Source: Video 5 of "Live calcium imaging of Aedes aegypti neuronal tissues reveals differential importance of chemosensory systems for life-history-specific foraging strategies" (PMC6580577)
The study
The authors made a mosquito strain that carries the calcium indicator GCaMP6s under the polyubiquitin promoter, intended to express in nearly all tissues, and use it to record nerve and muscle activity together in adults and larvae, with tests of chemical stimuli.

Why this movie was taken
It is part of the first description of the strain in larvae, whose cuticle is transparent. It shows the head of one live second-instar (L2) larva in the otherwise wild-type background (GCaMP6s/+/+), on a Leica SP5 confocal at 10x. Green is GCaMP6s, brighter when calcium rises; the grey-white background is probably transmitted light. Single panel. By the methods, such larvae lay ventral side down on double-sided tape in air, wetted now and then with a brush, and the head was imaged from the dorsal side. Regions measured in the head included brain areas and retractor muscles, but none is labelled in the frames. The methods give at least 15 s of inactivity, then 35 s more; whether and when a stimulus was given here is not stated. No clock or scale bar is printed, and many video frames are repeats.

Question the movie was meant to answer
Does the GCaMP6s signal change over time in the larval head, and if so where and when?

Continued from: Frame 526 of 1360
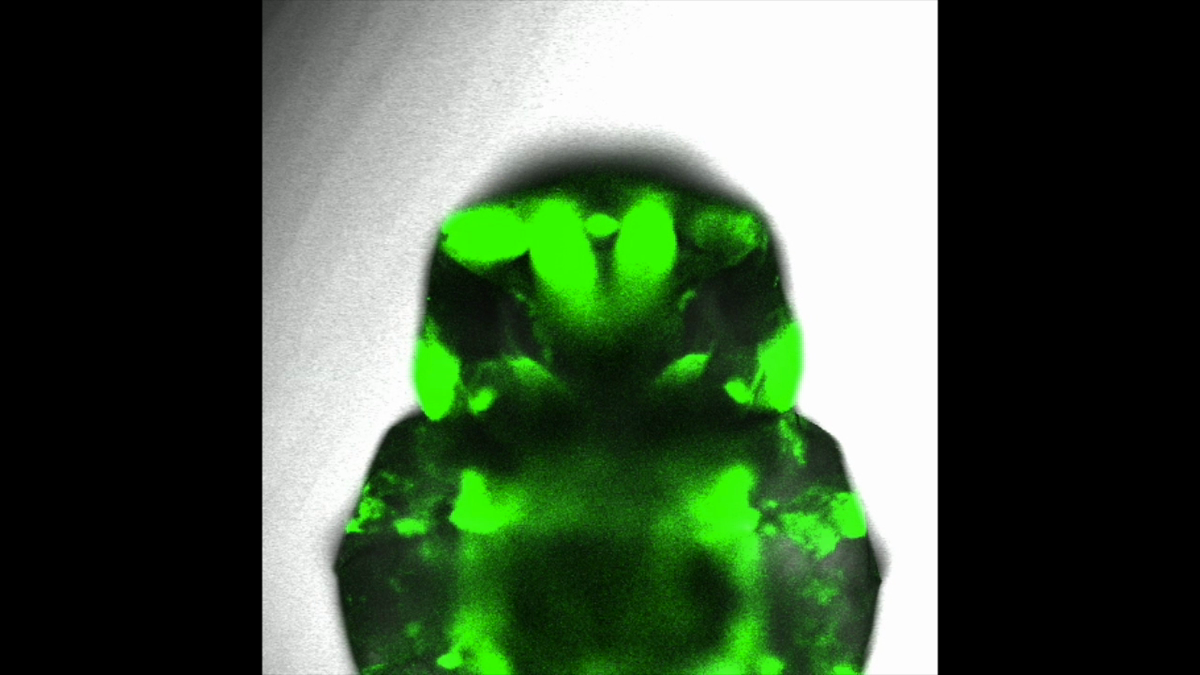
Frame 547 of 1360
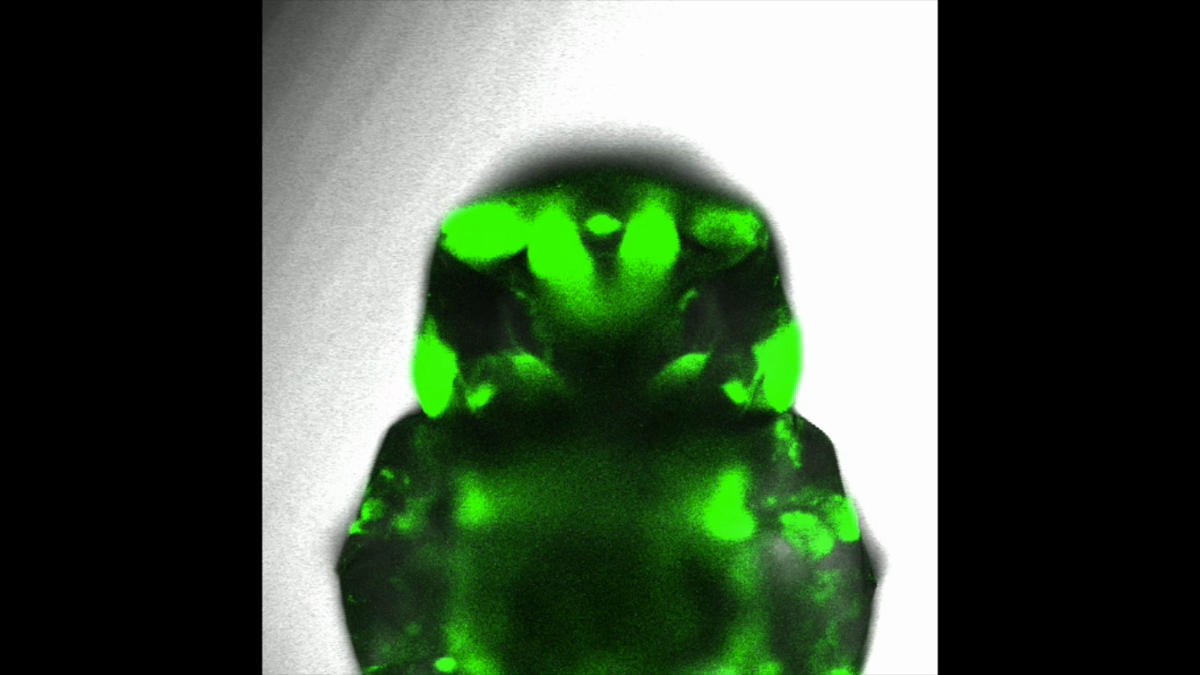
The larva's trunk and front head muscles begin to relax within the same scan. In the thorax, GCaMP6s drops in a single step on both sides. The side that had just caught up loses most, its front patch shrinking to a small spot, while the opposite patch narrows but stays bright. The lengthwise bands behind both patches fade, and the thorax becomes slightly narrower, as expected if shortened longitudinal muscles are letting the body lengthen. Calcium is probably returning to the sarcoplasmic reticulum, but the lateral clumps also change shape, so muscle leaving the optical section could account for part of so abrupt a fall.

In the head, the saturated zones of the inner bands shrink by about a quarter, from both ends, and the midline spot narrows, the first visible decline there. One outer mass stays saturated while its dim partner brightens somewhat, perhaps from weak late recruitment. The rear corners hold steady. Fading on both sides weakens my suggestion of drive alternating between sides.

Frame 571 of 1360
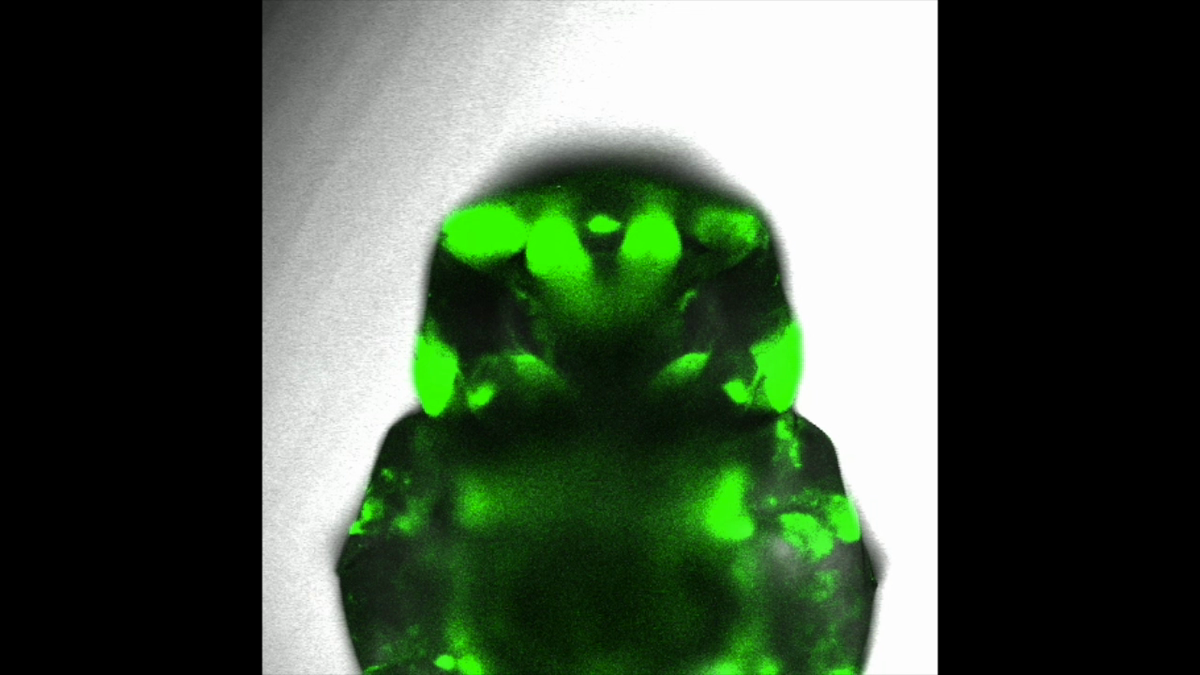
The larva's front head muscles and trunk muscles go on relaxing, and this time the fall looks more like calcium clearance than movement. After no visible change at first, GCaMP6s fades along the rear parts of the inner front bands, where they converge on the midline, and their saturated cores shorten. The weaker thoracic patch and the glow across the central thorax dim too. The head and thorax outlines, most lateral clumps and the posterior patches barely change, so calcium is probably being pumped back into the sarcoplasmic reticulum as motor drive wanes. A small spot that brightens low in the thorax, on the weaker side, could be tissue sliding into focus.

The dimmer outer front mass loses some of its slight gain, so any late recruitment there was weak and brief. Its partner, the stronger thoracic patch and the rear corners remain bright. They may have held more calcium or still be driven, but saturation can hide the start of their decline. The mid-head pair stays quiet.

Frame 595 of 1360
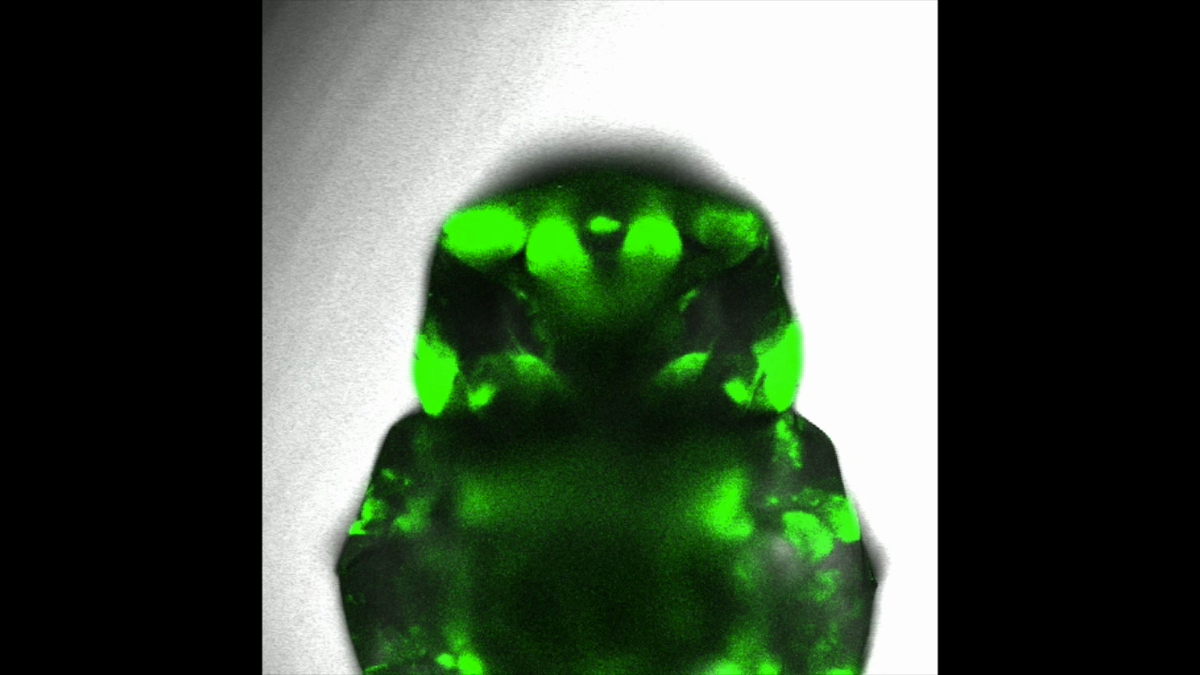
The larva's muscles keep clearing calcium, and the decline now reaches two that had stayed bright. In the stronger thoracic patch, GCaMP6s falls below saturation over much of its area and the bright core thins to a narrow, irregular strip. The lower edge of the bright outer front mass also turns slightly grainy, probably the first sign of its decline. Their late fading fits muscles that held more calcium or were driven longer, with saturation hiding the start.

The inner front bands continue to lose signal from their converging rear ends, so their saturated cores shorten further. The opposite thoracic patch and the central thoracic glow dim as well. The head and thorax outlines barely move and the posterior patches hold steady, which again favours calcium uptake into the sarcoplasmic reticulum, seen through the sensor's slow decay, over a focus shift. The rear corners stay saturated, so whether they are relaxing cannot be judged. No muscle is newly recruited, and the mid-head pair remains quiet.

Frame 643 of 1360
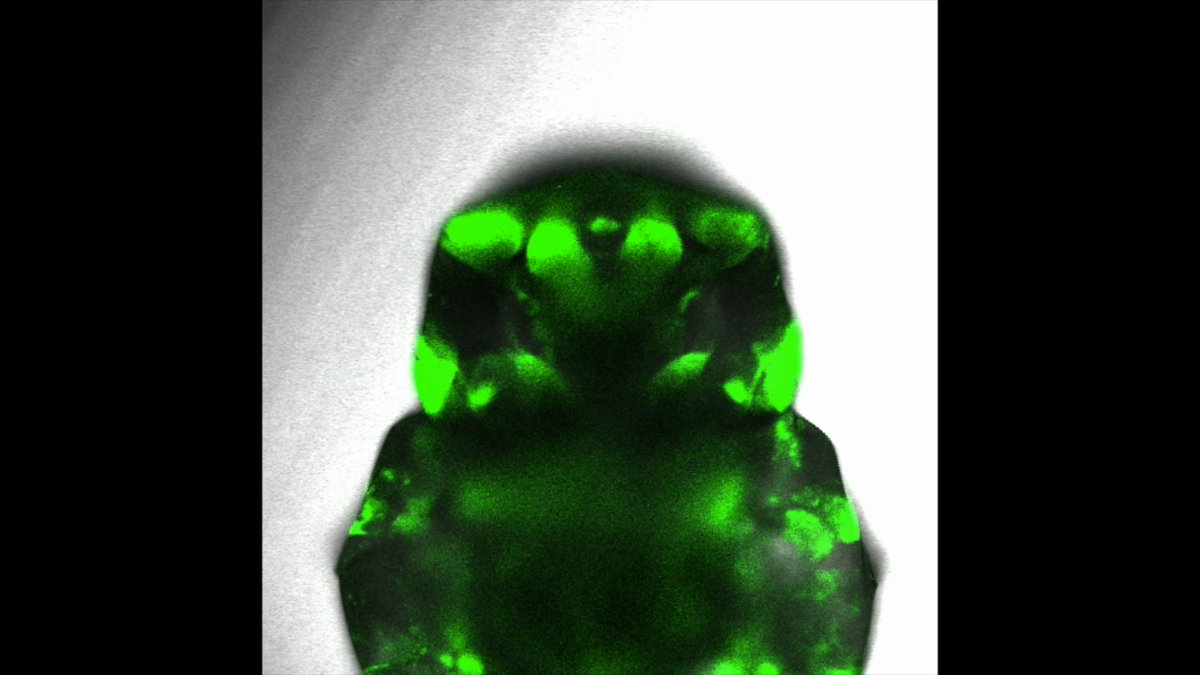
The larva's head and trunk muscles keep clearing calcium, and no new motor drive is visible to interrupt the decline. In the stronger thoracic patch, GCaMP6s loses its saturated core and fades to a soft glow in the same place, while the rest of the thorax dims slightly. The bright outer front mass shrinks from its rear edge, confirming that the graininess seen there earlier was the start of a real fall. The midline spot also weakens.

The inner front pair now decays unevenly: the muscle beside the bright outer mass keeps a larger saturated core, while its partner drops below saturation over much of its rear half. Motor drive was therefore probably stronger or longer on that side of the front head, although a slight tilt of the optical section could contribute. Steady head outlines and posterior patches again favour calcium reuptake over movement. The rear corners remain largely saturated, and the mid-head pair stays quiet.

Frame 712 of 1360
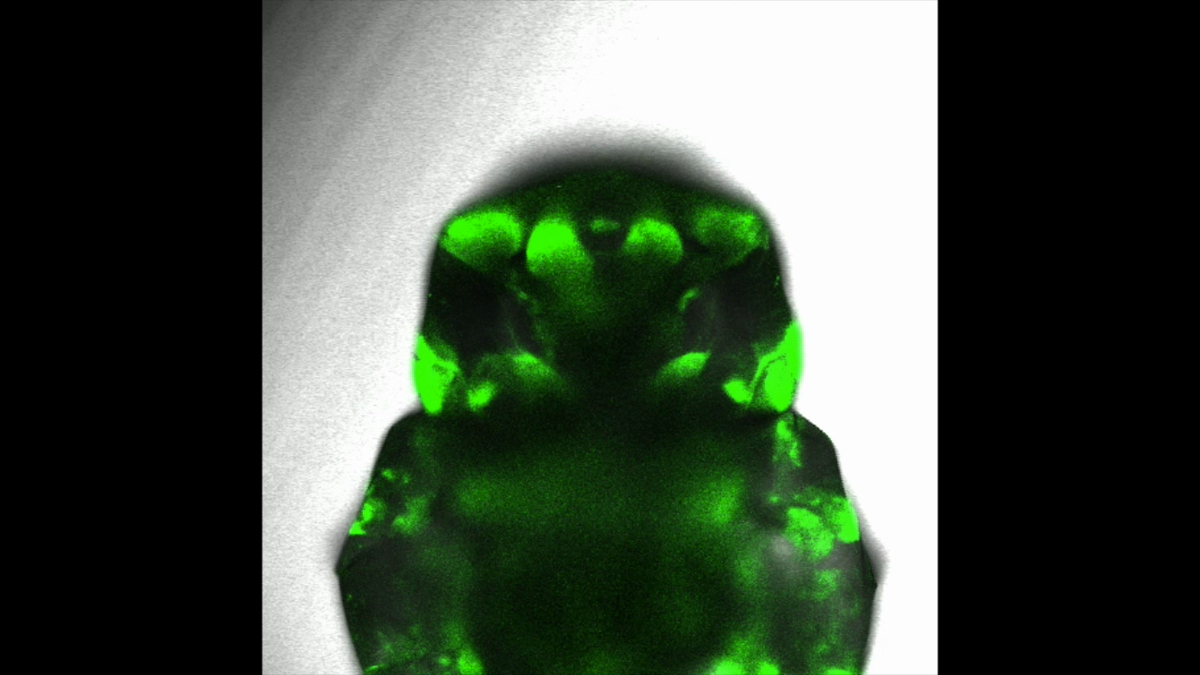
The larva's muscles go on clearing calcium, and the rear corners of the head, too saturated to judge until now, finally join the decline. There GCaMP6s falls enough for darker seams to show between bright compartments, perhaps boundaries between adjacent muscles or muscle and neighbouring tissue. The bright outer front mass turns grainy over more of its rear half, while the midline spot and the stronger thoracic patch dim further.

The inner front muscle beside that outer mass departs briefly from this decay. Its rear band fades first, then returns as a more distinct streak toward the midline before weakening again, while its partner keeps dimming. This could be a small burst of renewed motor drive on one side, but a slight shift into the optical section would look similar, so it is only a tentative event. It fits the earlier left–right difference in the front head. The posterior patches and head outline hold steady, and the mid-head pair stays quiet.

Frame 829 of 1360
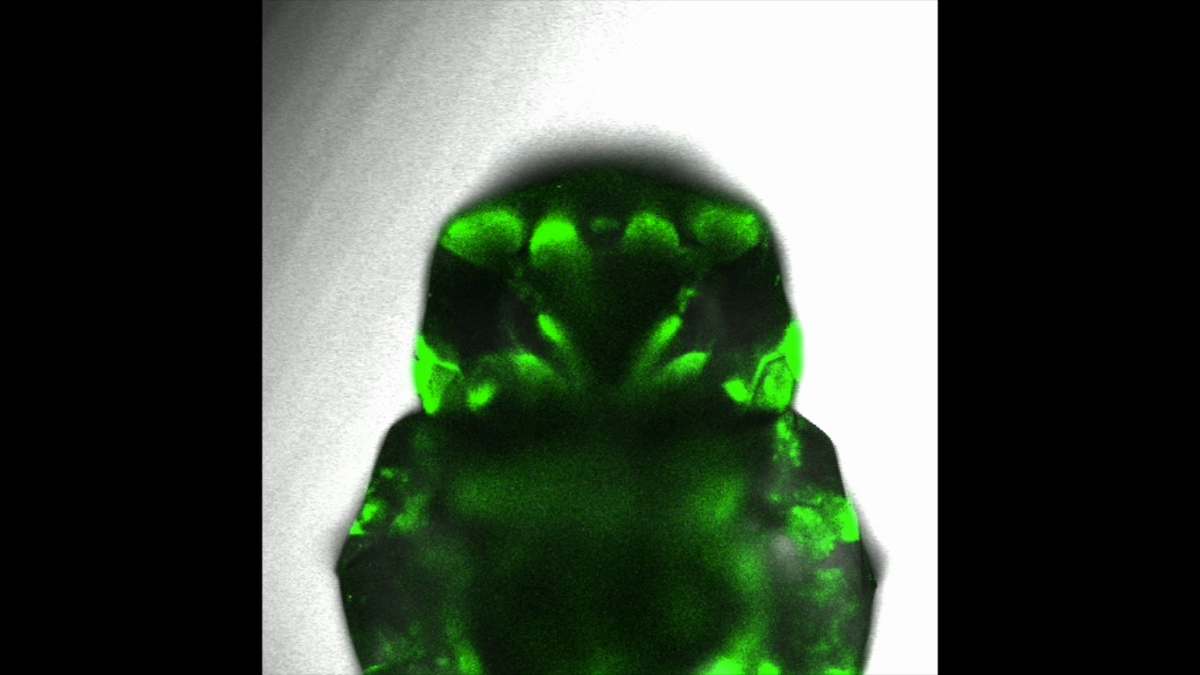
The paired mid-head muscles fire again, their third visible calcium transient, while muscles from the larger bout continue to recover. GCaMP6s in both oblique bands stays at baseline through most of the interval, then more than doubles on the two sides in one scan and restores the V. The thin strands meet the front ends of the bright bands, which supports their being attachments or extensions of these muscles. Both inner front masses slide slightly forward as the V appears, while the outer masses, posterior patches and head outline hold still. This local movement, as in the second transient, marks a real contraction rather than a focus shift, and fits poorly with a simple backward pull on those masses. The trunk and rear corners do not join, so this pair can be driven separately from the struggle-like bout.

In the rear corners, the seams sharpen and the compartments dim, as expected from continued calcium reuptake. The streak behind one inner front muscle returns once more, then fades. That muscle shifts slightly toward the midline each time the streak appears, while its partner and the strands stay in place, so a small one-sided twitch or a local slide into focus are both possible. On one side of the thorax, the band behind the front patch brightens slowly, too gradually for a muscle transient.

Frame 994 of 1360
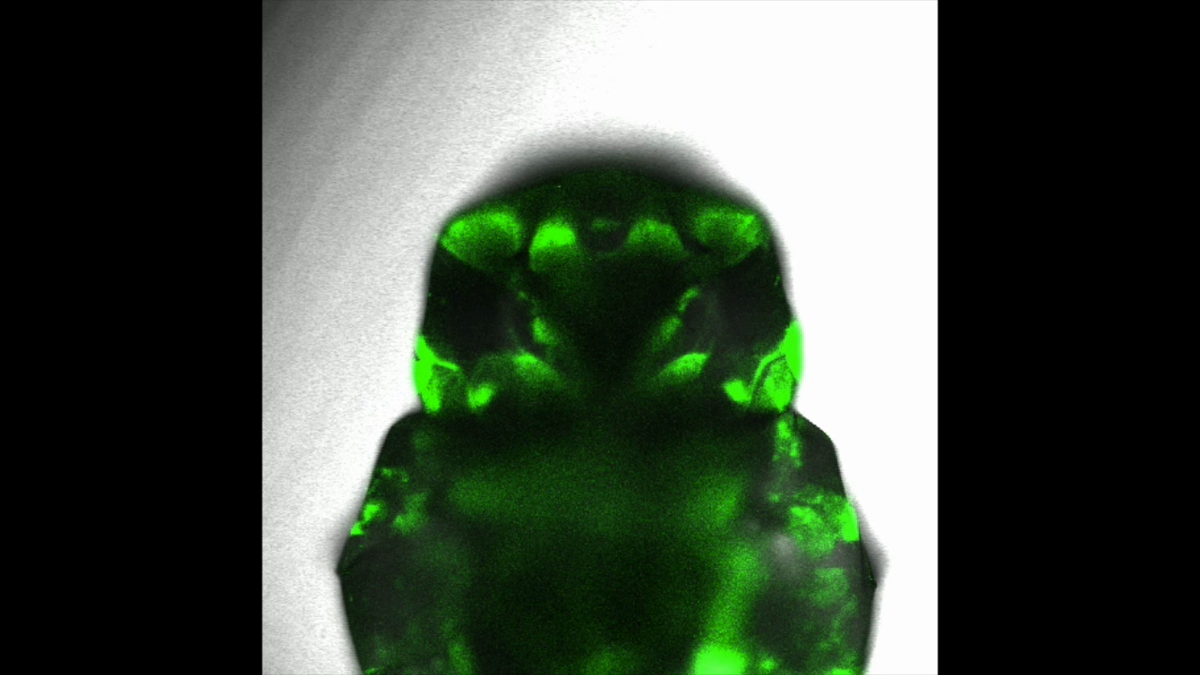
The paired mid-head muscles complete another cycle, and one side of the trunk then begins to respond. GCaMP6s in both oblique bands fades smoothly, probably as calcium returns to the sarcoplasmic reticulum, and rises again on both sides four scans after the third transient began. In this fourth transient the bands again swing inward and the inner front masses slide forward for one scan, then settle while the signal outlasts the movement. The steady posterior patches and head outline favour a shared motor command. Third and fourth transients this close together look like a short bout, though not yet a regular rhythm. A compartment in each rear corner also brightens slightly just afterward, first on one side and then the other.

In the thorax, the lengthwise band on the previously stronger side gains brightness slowly through most of the interval. At the very end it jumps, from mid-thorax backward, and shifts toward the midline, with a larger saturated patch behind it. This could be local recruitment of longitudinal muscle, but the shift means tissue has also moved within the optical section. Parts farther forward are drawn earlier in the same scan, so their lack of response here may only mean they were imaged too soon. The front head muscles do not join and keep slowly clearing calcium.

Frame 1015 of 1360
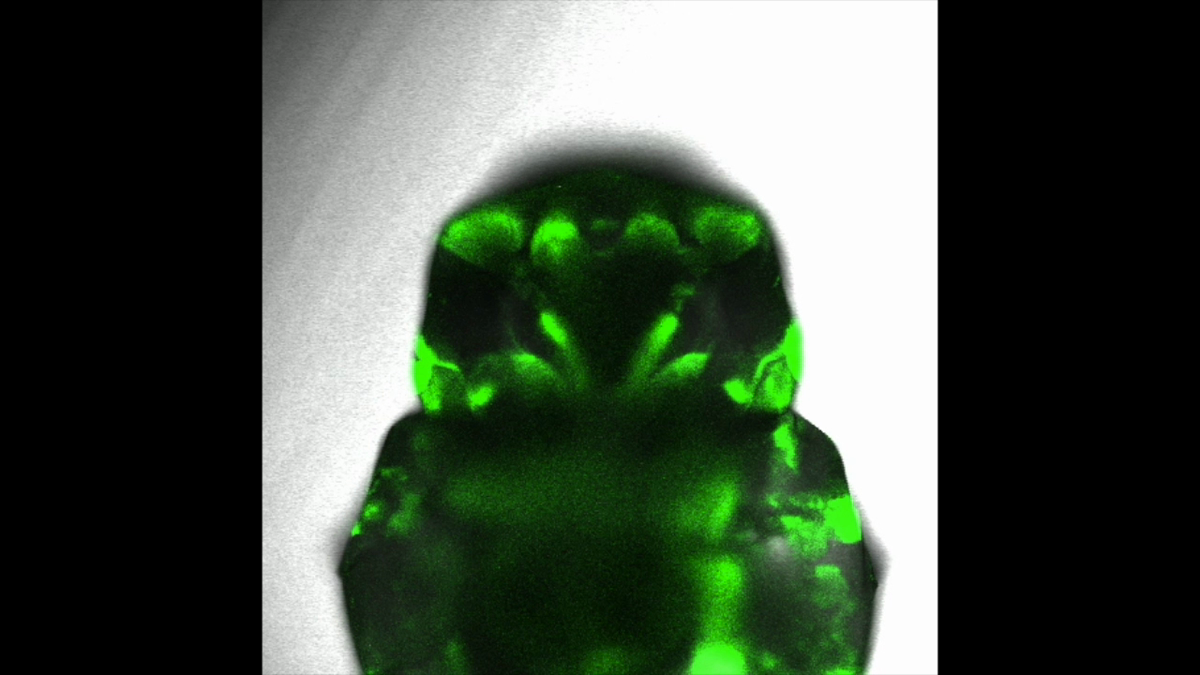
The larva's mid-head pair and one-sided trunk muscles are now active together, the first clear overlap of the two. GCaMP6s, which was fading in the oblique bands, jumps back to a strong V on both sides, a fifth visible transient, and the inner front masses again slide forward. It follows the fourth by the same four scans that separated the fourth from the third. Three equal onsets strengthen the case for a short run of repeated, perhaps rhythmic, shared commands, while the steady posterior patches and head outline again argue against a focus shift.

In the thorax, the response seen at the rear one scan earlier now includes the front patch on the same side, and the mid-thoracic band brightens. A dark gap separates them, so they are probably longitudinal muscles in series. Whether they were recruited from back to front is uncertain, since the scan reaches the rear last and may simply have caught the onset there first. The lateral clumps change shape and the thorax edge shifts slightly, so movement probably adds to the gain. The opposite trunk side stays dim, as expected for a weak bend. Head and trunk onsets fall within about one scan of each other, so one trigger could have reached both, but the even spacing suggests that the mid-head pair was due to fire anyway.

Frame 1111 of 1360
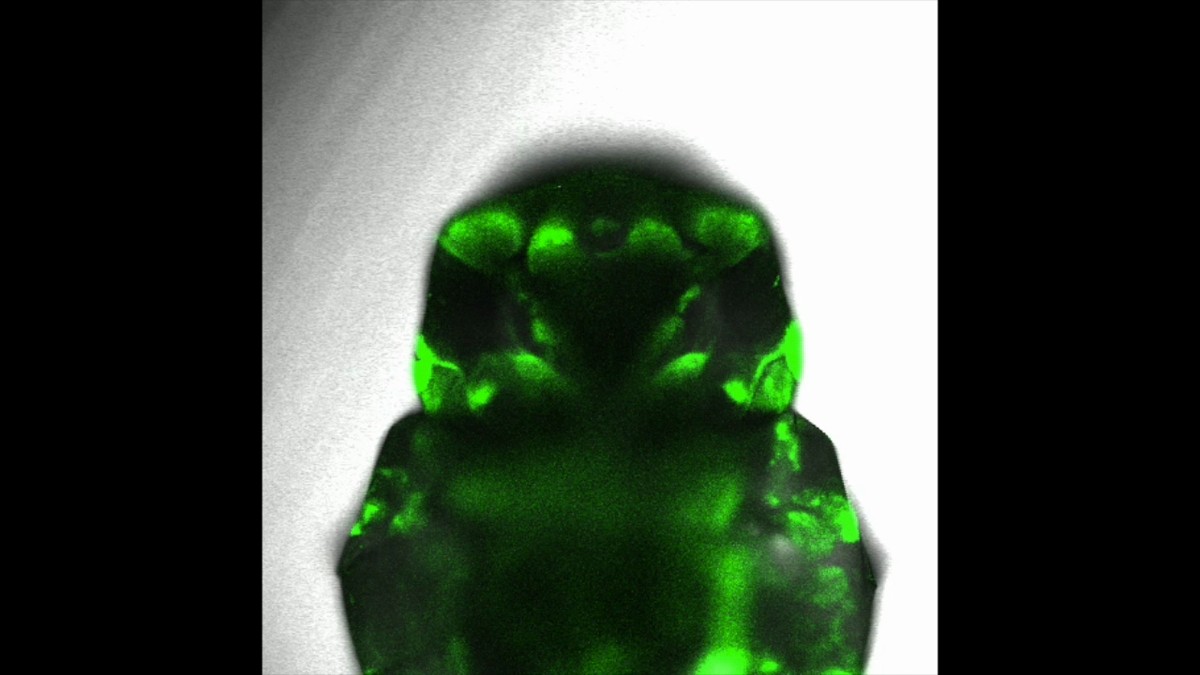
The paired mid-head muscles relax first and the one-sided trunk muscles follow later, so the two overlapped but are probably controlled separately. The inward swing of the bands and the forward slide of the inner front masses reverse within one scan, while GCaMP6s in the V stays strong. It then declines smoothly on both sides, about halving every 37 to 47 video frames, until only the front ends remain. The mechanical pull is thus short, and the slow tail, with posterior patches and head outline steady, fits calcium uptake into the sarcoplasmic reticulum plus the sensor's slow decay. No sixth transient appears.

The thoracic band and front patch hold nearly all of their signal for three scans while the V fades, far longer than calcium would last if drive to them had simply stopped, so trunk drive or a held posture probably continues. Toward the end the front patch loses a quarter of its brightness, the front part of the band softens, and the saturated patch behind it shrinks. The lateral clumps change outline at that moment, so relaxation and tissue movement probably both contribute. The opposite trunk side shows no comparable response, so drive does not visibly switch sides.

